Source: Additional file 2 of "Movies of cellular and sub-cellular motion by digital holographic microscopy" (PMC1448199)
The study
The authors build an off-axis digital holographic microscope (Mach-Zender type, transmission). A pulsed 532 nm laser is split into an object beam through the specimen and a reference beam, and a camera records their interference. Amplitude and phase images at chosen focal planes are later calculated from each hologram. They test it on a resolution target, blood cells, fibroblasts and living microbes.

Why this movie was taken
It is the raw hologram series of a living paramecium and euglenas (species not stated), from which separate amplitude and phase movies were calculated. Single greyscale panel, no stain or fluorescent marker. The fine, nearly vertical stripes are interference fringes from the tilted beams, not part of the specimen. Holograms are recorded out of focus, so objects can look blurred or surrounded by diffraction fringes. Laser and camera are described as triggered at 20 Hz; the frame interval and image area of this movie are not stated. About 38 of the 76 frames are distinct, so some are repeats. No clock or scale bar is mentioned.

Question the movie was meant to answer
What can be seen of the microbes, and of any change in their position or appearance over time, in the unreconstructed holograms?

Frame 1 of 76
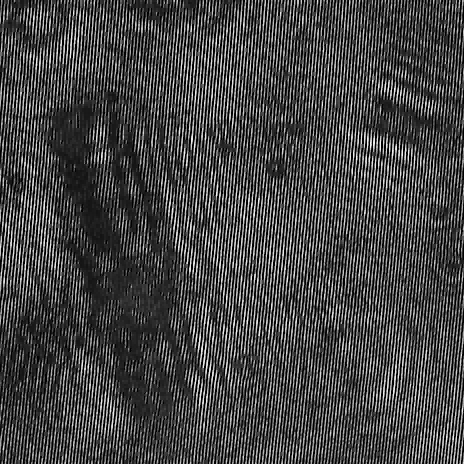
Two kinds of free-swimming protist share this water: a paramecium, a large ciliate, and euglenas, smaller flagellates. In paramecia generally, thousands of cilia beat in coordinated waves to drive the cell along a helical path and sweep bacteria into the oral groove, while contractile vacuoles expel water. Euglenas pull themselves along with a beating flagellum and can also bend by sliding the strips of their pellicle; their chloroplasts absorb light. Here no stain marks any of this. Contrast comes from cytoplasm and organelles that delay, scatter or absorb the laser light, and the series tests how much of the cells' movement survives in raw holograms.

The long, blunt-ended body is most likely the paramecium, by size and shape. Its cytoplasm disturbs the light so strongly that the carrier fringes fade over much of its length, most completely along one flank and in a broad patch past mid-body. That unevenness probably reflects dense contents such as food vacuoles or the macronucleus, although defocus prevents identification. A smaller disturbance across the field, with strong diffraction bands, is probably an out-of-focus euglena; in the refocused amplitude movie of the same holograms it is a short, rod-like body. A fainter, diffuse patch beside the large cell has no such outline and may be background. Cilia and flagella are not resolved, and one frame cannot show whether any cell is swimming.

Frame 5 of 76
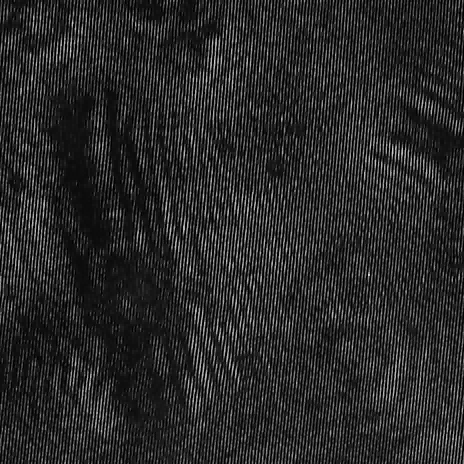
The smaller cells are on the move while the paramecium almost holds its place. The probable euglena across the field travels outward, away from the large cell: its dark core and flanking diffraction bands shift together in the same direction through the interval, as expected of a moving body rather than flicker. Another disturbance, near the paramecium's upper end, reaches progressively further into view and is probably a second small cell entering. Flagellar swimming is the likely driver, though slow drift in the water could carry either one, and no flagellum is resolved.

The paramecium shows only a slight shift of its flank and a changed pattern in the patch past mid-body, where some fringes return. A small roll or bend, or movement of vacuoles by cytoplasmic streaming, could do this. It may be resting or lightly confined, with its cilia still beating unseen. The overall dimming probably reflects laser output, so it says nothing about cell density.

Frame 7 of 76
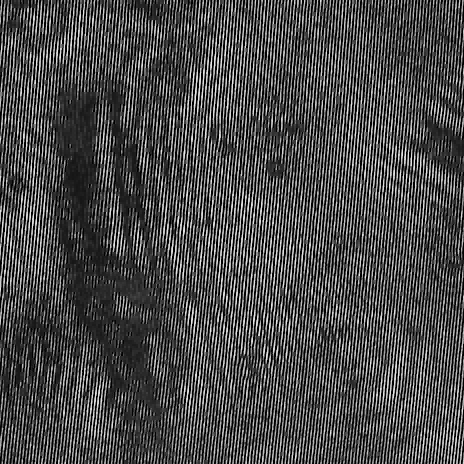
The paramecium is changing its posture while staying roughly in place. Its upper end shifts toward the field's interior, while its middle and lower parts shift the opposite way, so the outer flank now bows more and the lower body looks narrower. Opposite shifts along one body argue against simple drift. The cell probably rolled about its long axis, which would present an asymmetric body from a new side, or flexed its pliable cortex. Unresolved ciliary beating could drive the roll. The patch past mid-body is rearranged too, as expected if its contents turned with the cell, although compression can erase weak fringes, so no vacuole can be followed.

The probable euglena across the field continues outward, its core and bands still moving together, which favours sustained swimming or drift. The disturbance near the paramecium's upper end becomes fainter and spreads toward that end, perhaps a small cell moving or changing depth. Brightness recovers across the field, supporting laser fluctuation.

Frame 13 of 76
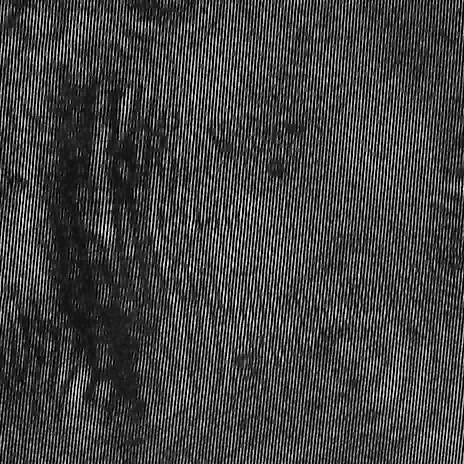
The paramecium swings its lower body outward while its upper end stays nearly in place, so it turns and straightens rather than swimming away. The displacement grows toward the lower end and builds steadily across the interval, with only a slight advance along the body axis. Uneven ciliary thrust along the cell, or gentle flexing of its cortex, could do this, perhaps with the upper end held by contact. Fringes return through part of the patch past mid-body as the whole pattern shifts, which still fits a roll, but streaming of the cytoplasm is not excluded.

The small disturbance near the upper end now travels down along the paramecium's inner flank. This steady course supports a separate small cell, probably a euglena passing above or below it, over a mere change in depth. The euglena across the field has carried its dense core almost completely out of view, leaving only weak bands at the border. The two small bodies move in different directions, which argues against one uniform current and favours active swimming.

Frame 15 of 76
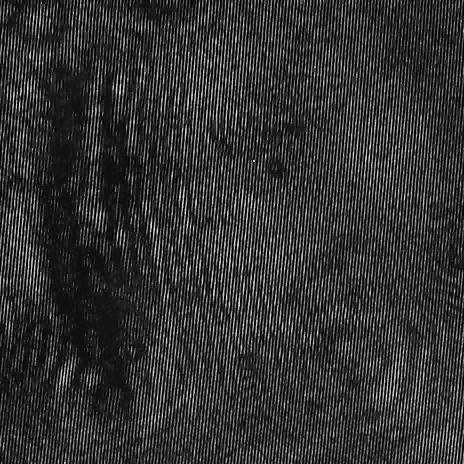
The paramecium now moves as a whole, swimming upper end first while slipping outward. Both ends, the bowed outer flank, the pale gap between the flank and the inner dark band, and the paired pale spots by the lower end all shift in nearly the same direction, and the advance along the body is at least as large as the outward slip. Such coordinated displacement points to translation more than further bending, and weakens my earlier suggestion that contact was holding the upper end. In this one step it advances more than half as far as it crept over all the frames before. Ciliary thrust is the likely driver, though local water flow could add a push. The internal pattern mostly travels with the body, so streaming or a large roll is not needed to explain this step.

The probable euglena beside the inner flank fades almost into the paramecium's own diffraction pattern. It is probably passing above or below the larger cell, but its course can no longer be followed reliably. The other euglena has left across the far border; the weak mark that remains there was already present in the first frame and has not moved.

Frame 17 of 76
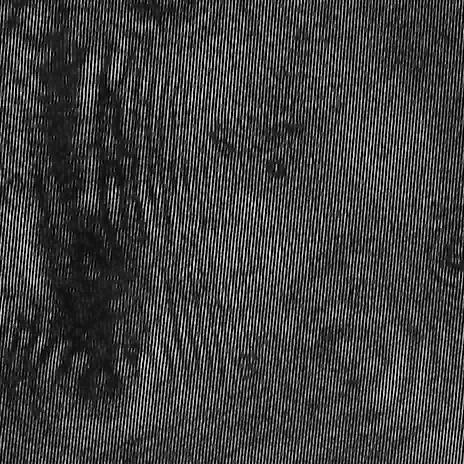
The paramecium is now swimming mainly along its own long axis, with the upper end leading. Both ends, the mid-body dark patch and the pale spots by the lower end all advance in that direction, with only a small outward shift. Small marks in the open water keep their positions, so the cell is moving rather than the stage. Metachronal ciliary beating is the probable motor, although the cilia remain unresolved and local flow could contribute.

The body also changes as it advances. Fringes reappear along part of the outer flank at mid-body, and the inner dark band splits and becomes patchier. Paramecia generally rotate as they swim, so a roll would fit, but a change in depth could produce the same pattern.

The object at the far border keeps its place. It is a separate fixed mark and not the euglena that left there, so it says nothing about that cell turning back. The small cell beside the paramecium's inner flank cannot be separated from the larger cell's diffraction, which fits its passing over or under the body.

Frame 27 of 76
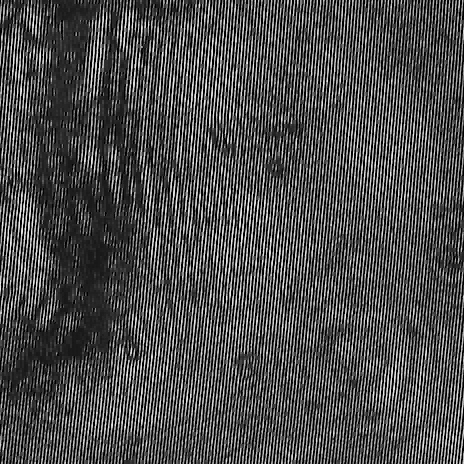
The paramecium keeps swimming upper end first, and its leading tip has now passed the field border. The pale patch in mid-body and the lower end advance steadily together, by roughly a tenth of the body length over the interval, while a small ring beside the lower body stays put and becomes clearer as the cell moves past. That confirms sustained translation rather than another brief postural change, most likely driven by coordinated ciliary beating, although the pace eases after the first step.

A dark band comes to reach obliquely outward from the trailing end. A second small cell, and not a flexed tail, probably makes it: in the refocused amplitude movie of the same holograms the rear stays smoothly rounded while a separate dark body appears beside it. This may be the probable euglena that earlier passed along the inner flank, now emerging from over or under the paramecium on its other side, though it could not be followed across the larger cell.

The fixed object at the far border does not move. Fluctuating overall brightness is again probably the laser.

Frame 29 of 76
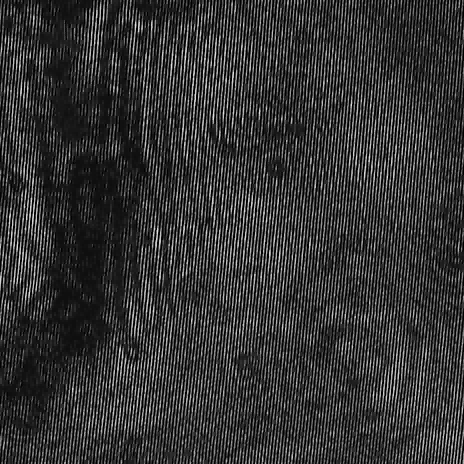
The paramecium keeps advancing at about its recent pace, and at the same time changes the way its body meets the light. A pale bridge now crosses mid-body above a dark arch, and the lower inner flank becomes straighter and broader, with parallel diffraction bands beside it. In the refocused amplitude movie the rear and a bright internal spot both move forward while the outline stays smooth. A roll about the long axis would explain so fast a rearrangement by turning dense contents and the asymmetric surface into new positions. Paramecia commonly roll as ciliary beating drives them, but a depth change could give the same pattern.

Behind the paramecium, the oblique band breaks up as fringes return near the rear, leaving a darker, more compact disturbance that extends farther backward and outward. A second small cell, probably a euglena, is moving away from the larger cell's rear, opposite to the paramecium's own course; its identity remains unresolved. The fixed object at the far border only loses contrast in this dimmer exposure.

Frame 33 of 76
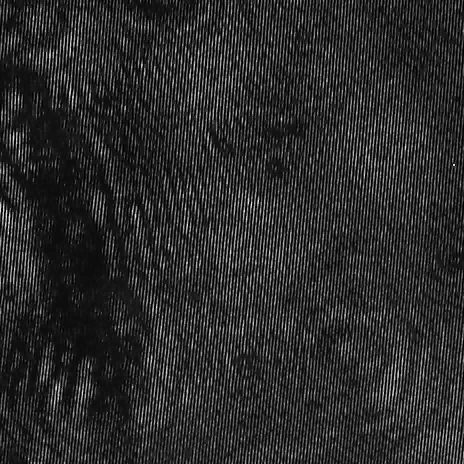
The paramecium abruptly reverses and reorients. Its body hardly shifts at first, then in the last step the whole cell drops backward by nearly a fifth of its length. The front comes back into view and swings outward, while the lower end swings inward and covers the ring it had just passed. Fringes return where the upper body lay, and diffraction bands along the inner flank now slant with the new axis. Both ends retreat together, which suggests reversed thrust, and their opposite sideways swings add a turn.

This resembles the avoiding reaction. In other work on paramecia, an action potential opens voltage-gated calcium channels in the cilia; calcium reverses the ciliary beat, and the cell backs up and turns [PMC8208649]. Here no obstacle or cilia are visible, and missing frames could exaggerate the jump. Whatever the front met would have lain outside the field.

The small disturbance behind the rear first moves farther backward and outward, then pale streaks take its place. That probable euglena has most likely left the field, and the larger cell's own diffraction now fills the corner. The object at the far border stays fixed.

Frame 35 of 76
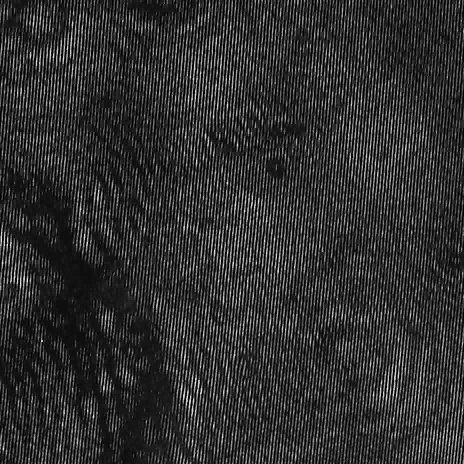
The paramecium is now backing away quickly, rear first, which strengthens the case for an avoiding reaction. Its upper end withdraws by about a quarter of the body length and uncovers open water with restored fringes, while the lower end reaches past the field border. Both ends shift the same way and the axis tilts further, so the retreat continues together with the turn. Fixed marks in the open water stay put, which rules out stage movement. Reversed ciliary beating, driven by calcium entry, is the probable cause, though neither cilia nor a stimulus is seen.

The solid dark trunk narrows at mid-body and opens below into dark bands separated by pale gaps. A roll during the retreat would fit, as would a change in depth. No small cell is recognizable beside it now. A local current is hard to exclude, since the fixed marks are probably stuck to the glass, but a current alone would not be expected to turn the cell as it carries it.

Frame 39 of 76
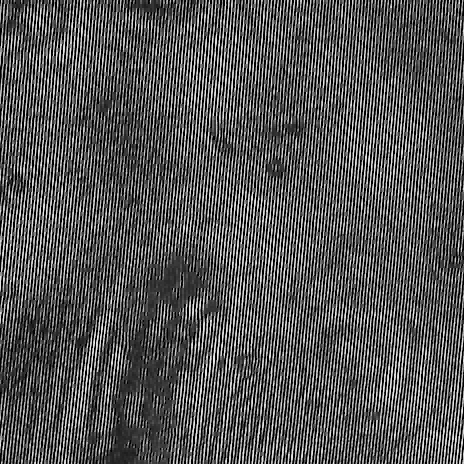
The paramecium has stopped backing straight away and is swinging its front end into a new direction, the turning phase expected after reversal in an avoiding reaction. The upper end first retreats farther and moves inward as the body comes almost upright. It then sweeps inward again with little further retreat, while the part near the lower border stays close to its previous place. The axis now leans opposite to its earlier tilt. Going by the cell's length in earlier frames, nearly half of it is now out of view, so the pivot lies around mid-body or behind it. In other work on paramecia, groups of cilia return to their normal beat at different times as calcium falls, and this asymmetry turns the cell before forward swimming resumes [PMC9946239]. That probably drives this turn, though the cilia remain unseen.

The trunk looks narrower and patchier, which fits rolling or a depth change, but compression also erases fringes here. The separate dark patch on its outer side was there before the cell arrived, so it is background and not a neighbour.

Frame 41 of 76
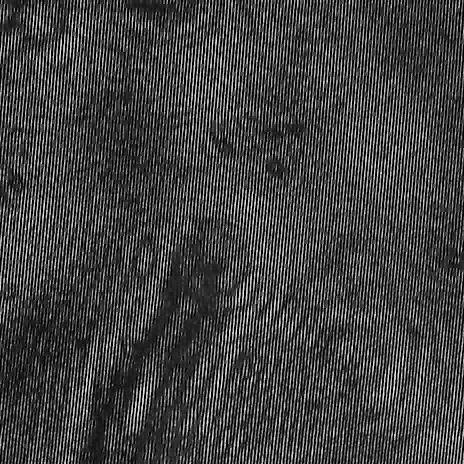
The paramecium is still turning, and its retreat seems to have ended. The upper end swings a little farther inward and moves slightly forward, while the part near the lower border shifts much less, so the long axis leans slightly more. The displacement grows toward the front, which keeps the pivot near or beyond the border, as in my last note. This fits the late phase of an avoiding reaction, when cilia probably regain their forward beat unevenly. The turn has slowed greatly since the previous sweep, and the advance is too small to show that forward swimming has resumed.

The patchy trunk resolves into two dark bands that join near the upper end, with fringes preserved between them. They probably mark opposite flanks of the cell, revealed by a roll or depth change; in the refocused amplitude movie of the same holograms the body keeps one continuous outline. The dark patch on the outer side stays put as the body turns, as expected of background.

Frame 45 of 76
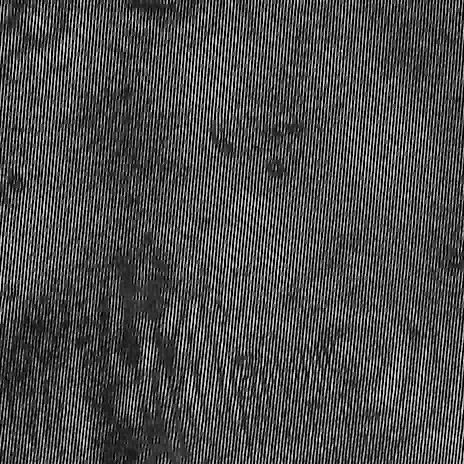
The paramecium has not settled on a new course: its front end now swings back outward while the body near the lower border stays almost in place, so the long axis goes from a steep lean to nearly upright. The tip travels about equally far in each of the two steps and drops back slightly, so forward swimming has not resumed. In other work on paramecia, the front turns while the rear stays still during an avoiding reaction; because the cell also revolves about its long axis, a fixed viewpoint can show the turn alternate between left and right [PMC8208649]. That would look like this to-and-fro swing. A second, weaker reversal or contact with something unseen below the border is also possible.

The two dark bands first merge near mid-body, then separate into patches joined by a bridge, which fits a roll or depth change. The outer flank also bows as the front swings, so gentle flexing of the cell may contribute. The dark patch on the outer side does not move.

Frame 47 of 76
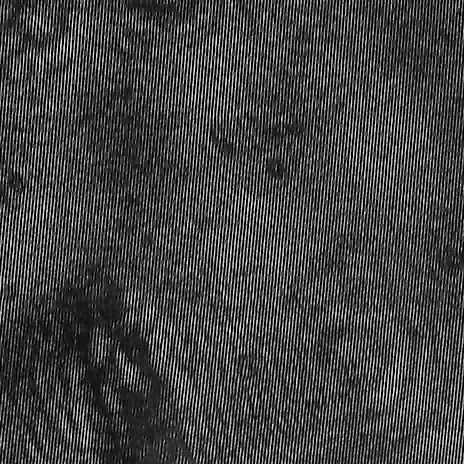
The paramecium keeps sweeping its front end outward, carrying the long axis past upright so that it leans the opposite way from the steep tilt two notes ago. The tip moves far outward and drops back a little, while the body near the lower border shifts only slightly, so the pivot lies toward the rear of the visible part. A swing that continues through upright fits the conical sweep of an avoiding reaction better than a brief rebound, probably because cilia on different sides are still beating unevenly. Forward swimming has still not resumed.

The patches along the trunk open into two dark bands that enclose a pale interior with a compact dark body near the rear. This fits a roll exposing both flanks, and the compact body could be a food vacuole, the macronucleus or defocus. The front now overlaps the fixed background patch on its outer side, so the darkening there is no sign of contact with another cell.

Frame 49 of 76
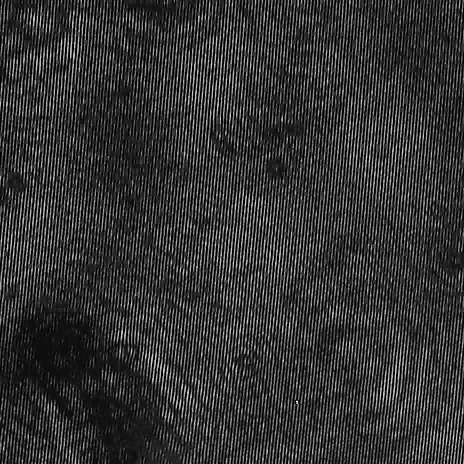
The paramecium is still turning, its front end swinging farther outward about a pivot near the rear of its visible part. The trunk near the lower border hardly shifts, and the diffraction bands along the inner flank slant with the new axis. The tip also drops, but a swing along an arc accounts for most of that, so renewed backing is not needed to explain it; nor has forward swimming resumed. One-directional turning over successive steps still fits the sweep of an avoiding reaction, probably driven by uneven recovery of the ciliary beat.

The front becomes a broad, dense patch where fringes almost vanish, while the pale interior behind it narrows and the compact body near the rear is no longer distinct. A roll or tilt in depth could stack more cytoplasm in the light path, and overlap with the fixed background patch, now inseparable from the front, adds to the darkness. That loss of the compact body weakens its reading as one identifiable organelle.

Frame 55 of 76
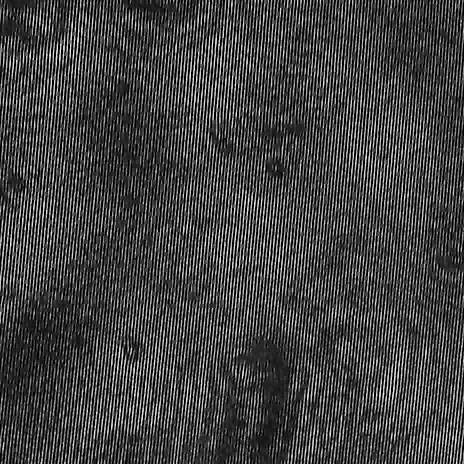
The paramecium is still casting about for a direction: its front end reaches the far limit of the outward swing, then reverses and sweeps back inward. The body first sinks and tilts until it lies nearly flat, then partly rises and steepens, and in the last, much larger step stands nearly upright well inward of its old place, leaning slightly the other way. If the hidden part keeps its earlier length, a turn about a point near mid-body, just below the border, carries most of that shift, and the cell as a whole moves much less than its front. This return fits the conical sweep of an avoiding reaction, with ciliary beating still uneven, although a second reversal or missing frames could contribute, and sustained forward swimming is not shown.

The rounded front now shows two dark flanks around a paler interior, so the earlier dense front was probably a matter of tilt, roll or overlap. The outer dark patch stays behind, diffuse and unmoved, as fixed background.

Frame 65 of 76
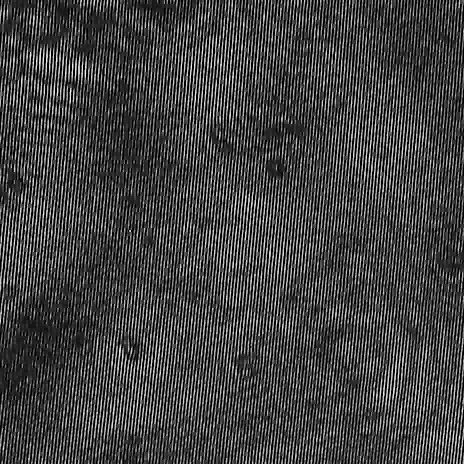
The paramecium leaves the field. Its front swings farther inward and sinks as the body leans over, still showing two dark flanks around preserved fringes. The dense body then disappears past the lower border, leaving curved diffraction bands that weaken as it presumably moves farther off. The lean continues the sweep that brought the front across, so a further turn about a point near mid-body could by itself carry the tip out of view. Renewed backing by ciliary reversal may have helped, but what happens beyond the border is hidden. The avoiding reaction therefore never visibly ended in forward swimming. The fixed ring pattern that the front overlapped reappears in place, so it belongs to the background and not to the cell.

After that exit, across the field, a new disturbance spreads in from the corner, its dark patches and strong bands advancing over successive steps. This is probably another cell swimming in, of unresolved identity. The object at the far border has not moved since the first frame and is most likely fixed debris.

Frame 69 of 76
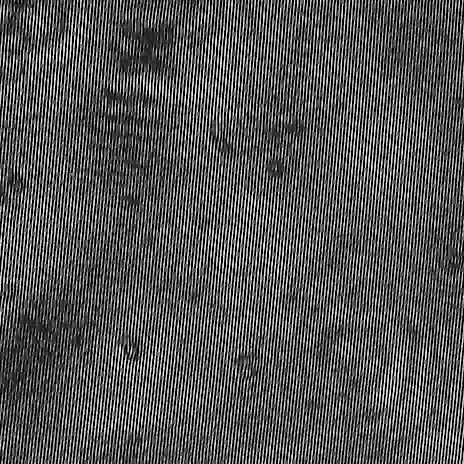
The newcomer keeps travelling into the field and is one small cell, probably a euglena. Its dense core clears the corner and moves about its own width sideways over two similar steps, while the stack of diffraction bands below travels with it. A core and bands that shift together indicate a single moving body. In the refocused amplitude movie of the same holograms it is a slender rod, about a quarter as long as the paramecium and aligned roughly with its path. That ratio fits euglenas, about 50 micrometres long in Euglena gracilis [PMC11588070], beside a paramecium of about 200 micrometres in P. caudatum [PMC8208649], though neither species is stated here. The paramecium re-entering is therefore unlikely.

Euglena gracilis swims along its long axis, pulled by one flagellum, and rolls as it goes [PMC11588070]. That would explain the steady course and the patchy, changing core, although no flagellum is resolved and a depth change could also alter the pattern. The rings, the diffuse patch by the near border and the object at the far border all hold their places, so the stage is still, but fixed marks cannot exclude drift in the water. The paramecium has not reappeared, so how its retreat ended stays unknown.

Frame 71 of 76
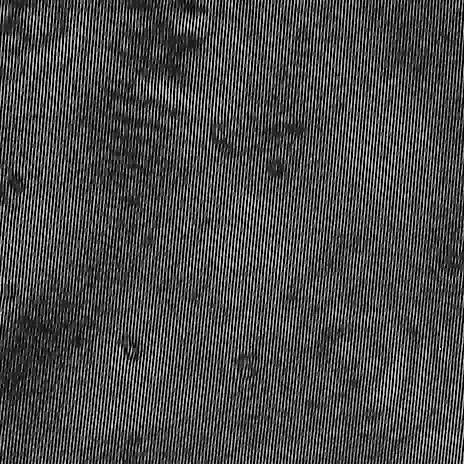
The newcomer, probably a euglena, keeps moving and now appears to turn as it goes. Its dense core advances sideways by roughly half its width and slightly farther into the field, while the nearest bands change from almost level to a clear slant. The more distant bands shift much less than the core, so this is not a simple slide of the whole pattern, as I described last time. In the refocused amplitude movie of the same holograms its rod-like body also tilts more steeply, with the leading end turning into the field, which supports a real change of heading. Euglena gracilis turns by switching its flagellum to a second beat pattern, and it rolls as it swims [PMC11588070]; either could act here, but a bend of the pellicle could contribute.

The dark patches at the border beyond the core were there before the newcomer came, so they belong to the background and not to its body or to another arriving cell. The background rings and the object at the far border stay put, so the motion is not stage movement.

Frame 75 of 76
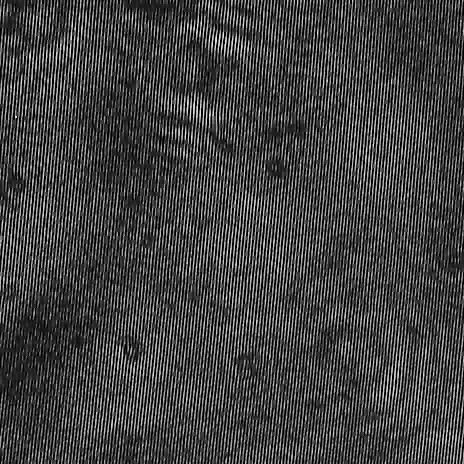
The newcomer, probably a euglena, keeps swimming farther into the field and now travels roughly along its own long axis. Its core advances in both steps, sideways and inward, and the second step is the shorter. Parallel bright bands now flank it on both sides, and their slant roughly matches its path, as expected of an elongated cell that has turned and is following its new heading. A beating flagellum is the probable motor, though it is unresolved and local drift could contribute. The shorter step could mean slowing or uneven frame timing.

The core becomes paler and more broken as it moves. A roll would fit, since euglenas generally rotate as they swim, but so would a change in depth; the dimmer last exposure explains only part of it. The dark patches at the border remain behind, as fixed background should.

The rings and the far-border object stay put, and the paramecium does not return. Raw holograms thus record the cells' paths and turns, but leave their motors and organelles unresolved.

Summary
Contrast in these unstained cells comes from cytoplasm and organelles that delay, scatter or absorb laser light. Times are frame numbers because the interval is unknown. The probable paramecium first crept forward by only about a twentieth of its length, shifting and flexing or rolling (frames 1–13). It then swam one end first (13–29), fastest from 13 to 19, until its tip passed the field border. Between 31 and 33 it abruptly backed by nearly a fifth of its length and turned; by 35 it had retreated by about another quarter. Its leading end then swept to and fro about a point near mid-body (35–57), and it was out of view by 59. Paramecia generally swim by coordinated ciliary beating; calcium entry reverses the beat during avoiding reactions [PMC8208649], and uneven recovery of the beat turns the cell [PMC9946239]. That probably explains the retreat and sweeps, though neither cilia nor calcium was seen.

Small, rod-like cells, probably euglenas, came and went. One left across the far border by 15. A second entered by 3–5 and passed along the paramecium's inner flank until about 15; a small body that emerged behind the paramecium's rear and moved outward (25–31) may be the same cell. Another entered by 61, turned and kept travelling to 75. The object at the far border, the outer dark patch near the paramecium's turn and the patches at the newcomer's border were there from frame 1 and never moved, so they are background.

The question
The movie answers partly. Raw holograms clearly show that the large cell changes position and orientation: compare frames 13 and 17 for advance, 31–35 for retreat, and 39 and 49 for turning. By 59 it is absent. Its trunk also changes from solid to patchy or two-banded (39–55), but rolling and depth change cannot be separated; the companion amplitude movie, refocused from the same holograms, keeps one continuous outline, so much of the patchiness is defocus. Smaller cells appear as dark cores with diffraction bands that move together (1–13 and 61–75), so paths can be followed but identities remain probable. Fixed rings and patches show that the stage did not move, but they cannot exclude water currents. Cilia and flagella are not resolved, organelles cannot be identified, and real speeds cannot be calculated without scale and frame interval.

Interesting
First, the paramecium reverses, then its front sweeps to and fro until it leaves without visibly resuming forward swimming (33–57). This could be a prolonged or repeated avoiding reaction; a cell that turns its front while revolving can seem to swing left and right from a fixed viewpoint [PMC8208649]. I am moderately confident in the movements but less so in the mechanism, because the front is inferred only from the first swim. Wider, timed imaging with ciliary detail and calcium-channel mutants could test it.

Second, the same cell creeps and swings for some time before swimming off (1–13). It may have been held loosely by surface contact, which can slow paramecia. Confidence is low. Three-dimensional tracking at different distances from a surface, with tracer beads to measure flow, could test this.

Third, the trunk's dark flanks, pale interior and compact dark body appear and vanish as it turns (39–55). Rolling could bring asymmetric contents into different projections. Confidence is low. Reconstructing phase at several depths, alongside fluorescent labelling of the macronucleus and food vacuoles, could separate rolling from defocus.

